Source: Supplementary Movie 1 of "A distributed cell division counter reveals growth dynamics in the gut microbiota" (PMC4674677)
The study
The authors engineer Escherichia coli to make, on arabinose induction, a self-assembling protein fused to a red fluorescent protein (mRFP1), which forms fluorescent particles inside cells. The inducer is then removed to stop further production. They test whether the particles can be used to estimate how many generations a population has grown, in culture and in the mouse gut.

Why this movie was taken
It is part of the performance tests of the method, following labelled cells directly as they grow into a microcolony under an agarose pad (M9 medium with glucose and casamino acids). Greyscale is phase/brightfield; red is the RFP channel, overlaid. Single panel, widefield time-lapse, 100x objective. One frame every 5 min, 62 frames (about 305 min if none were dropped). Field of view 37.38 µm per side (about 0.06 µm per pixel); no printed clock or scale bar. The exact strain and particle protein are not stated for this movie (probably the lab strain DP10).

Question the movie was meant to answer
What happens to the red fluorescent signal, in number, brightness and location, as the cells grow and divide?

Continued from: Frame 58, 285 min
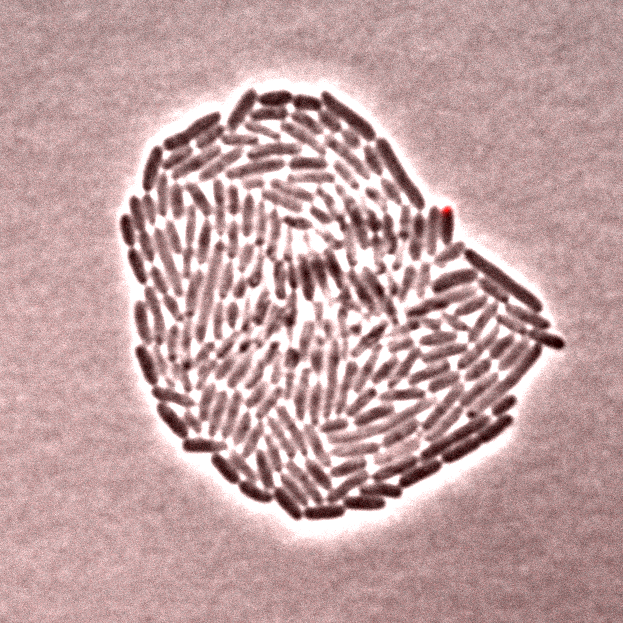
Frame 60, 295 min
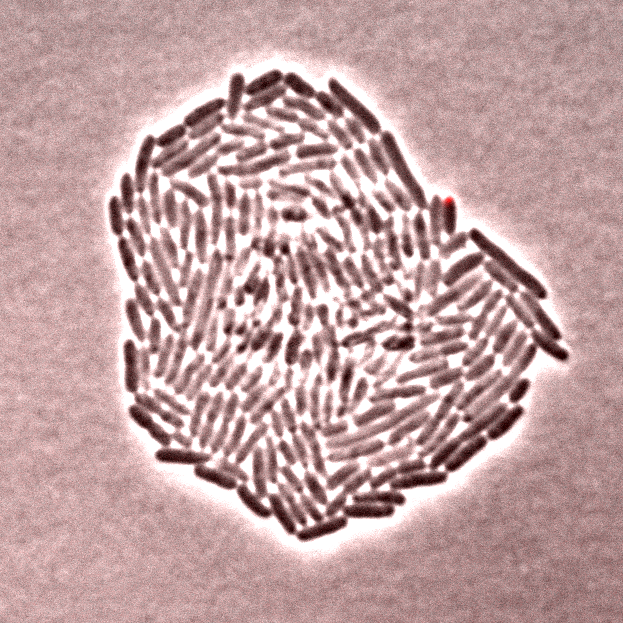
The second layer is probably spreading outward from the colony's crowded centre while the rim keeps growing and dividing. The row of dark rods noted at 285 min fades by 295 min, as new dark rods and small round spots appear around and below it. That moving pattern fits living cells crossing and tilting better than fixed debris, but some lysis in the bright gaps remains possible.

At the rim, two lower-edge rods lengthen from about 2.5 to just over 3 µm, a pace close to the colony's doubling rate. A long upper-edge rod splits by 295 min, and a nearby rod swings upright as growth pushes outward. The outline advances by up to about 1.2 µm.

I estimate 230–260 cells, nearly seven doublings, so the single mRFP1 particle marks about 0.4%. It remains compact at the old pole of its carrier, which is still near 2 µm about 125 min after birth and moves only passively.

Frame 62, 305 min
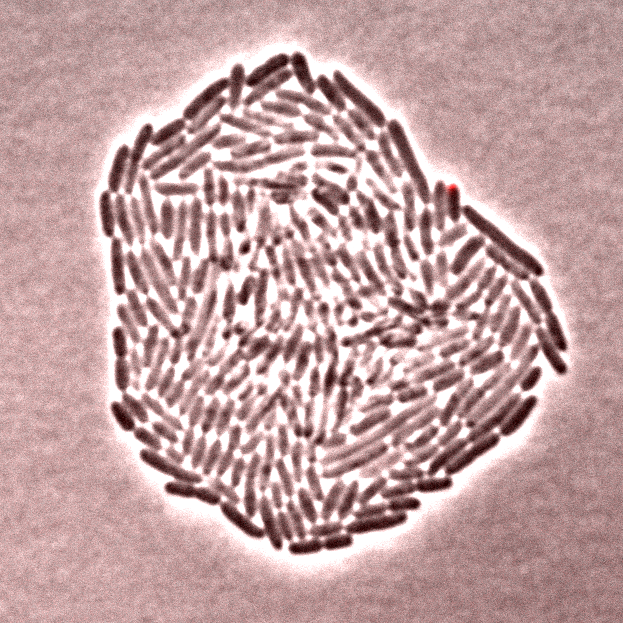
The colony ends the movie still growing while its second layer probably spreads. Crossed or darkened rods now appear nearer the top rim and farther down toward the lower edge. The dark row in the middle strengthens at 300 min, then loosens, as expected of living cells moving past one another. At the rim, the rod at the lower tip divides by 305 min, a left-edge rod probably does too, and a lower-left rod lengthens to about 3.3 µm and narrows near mid-length.

I estimate 260–300 cells, about seven doublings at roughly 42 min each. The single compact mRFP1 particle has gone from marking one of two cells to about 0.35%, without visibly splitting or leaving its old pole. It is dimmer than before: its summed signal is about 40% below that at 155 min, through bleaching, focus or slow loss, which this overlay cannot separate. It remains easy to detect.

Its carrier lineage divided only five times and remains near 2 µm, 135 min after birth. Particle conservation therefore lets the labelled fraction report average population growth even though this carrier stalled; the cause of its arrest remains unresolved.

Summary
The engineered *E. coli* carry a stock of self-assembling mRFP1 fusion protein made before the inducer was removed, so division can only share out what already exists. At 0 min, two sister rods are joined at a septum, and one has a bright particle at its old pole. The carrier lineage divides at about 25, 55, 80, 115 and 170 min. Each time, one daughter inherits the whole particle, which appears to stay at the old pole, although folding makes its position uncertain at 45–55 min. Polar retention probably reflects slow diffusion of large assemblies and hindrance by the nucleoid, as shown for other *E. coli* aggregates (PMC3636022).

The colony meanwhile grows to roughly 27 cells by 155 min, 90 by 230 min and 260–300 by 305 min, about seven doublings at 42 min each. That average hides differences. The first carrier's descendants double about every 27–30 min at first, while the original sister stops lengthening near 5 µm after about 35 min and is never seen to divide. The carrier stalls near 2 µm after 170 min. Confined growth buckles cell chains, aligns rods side by side and, from about 255 min, probably pushes central cells into a second layer. The colony's footprint then doubles in about 50–60 min instead of about 45, as in other microcolonies that start to invade the agarose (PMC4208374).

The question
The movie answers number and location clearly for the bright particle, and brightness only partly. One bright particle remains throughout, passes undivided through five divisions, and sits at its carrier's old pole. The fraction it labels falls from one in two (0 min) to about one in 27 (155 min), one in 90 (230 min) and roughly 0.35% (305 min), as dilution by growth predicts. It stays detectable, but its summed signal falls by about 40% between 155 and 305 min; focus, bleaching and slow loss cannot be separated, and saturation in the overlay limits the measurement. Two weak foci, well above background, also recur until about 65 min, one in the original sister and one in the first particle-free daughter, before fading from detection. They are probably small assemblies, so the starting labelled fraction depends on the detection threshold. This is one bright lineage, and late counts are estimates.

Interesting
1. The carrier's cycles lengthen from about 25–30 to 55 min, then it stalls for at least 135 min. It is not alone: the original sister (from about 35 min), the carrier's sister from the 80 min division (the thick neighbour, from about 115 min), two short interior rods and its probable sister from the 170 min division also stall nearby. Most of these stalls precede the possible lysis at 185–190 min, so it cannot be their common cause. Because cells without the bright particle stall too, particle burden alone is unlikely; position, shared ancestry and light damage remain guesses. Many carriers could be compared with particle-free relatives in a mother machine, with a membrane-integrity dye and varied light dose.

2. An edge cell grows to about 9.5 µm before dividing near mid-length at 235–240 min, so septation was delayed while growth continued. SOS induction is one guess. The delay is well supported; FtsZ and SOS reporters could test its cause.

3. The interior shows crossed rods and round spots from about 255 min. A second layer is likely, but some lysis is possible. Confocal stacks with a viability dye would separate them, and varying agarose stiffness would test whether pressure sets its onset.

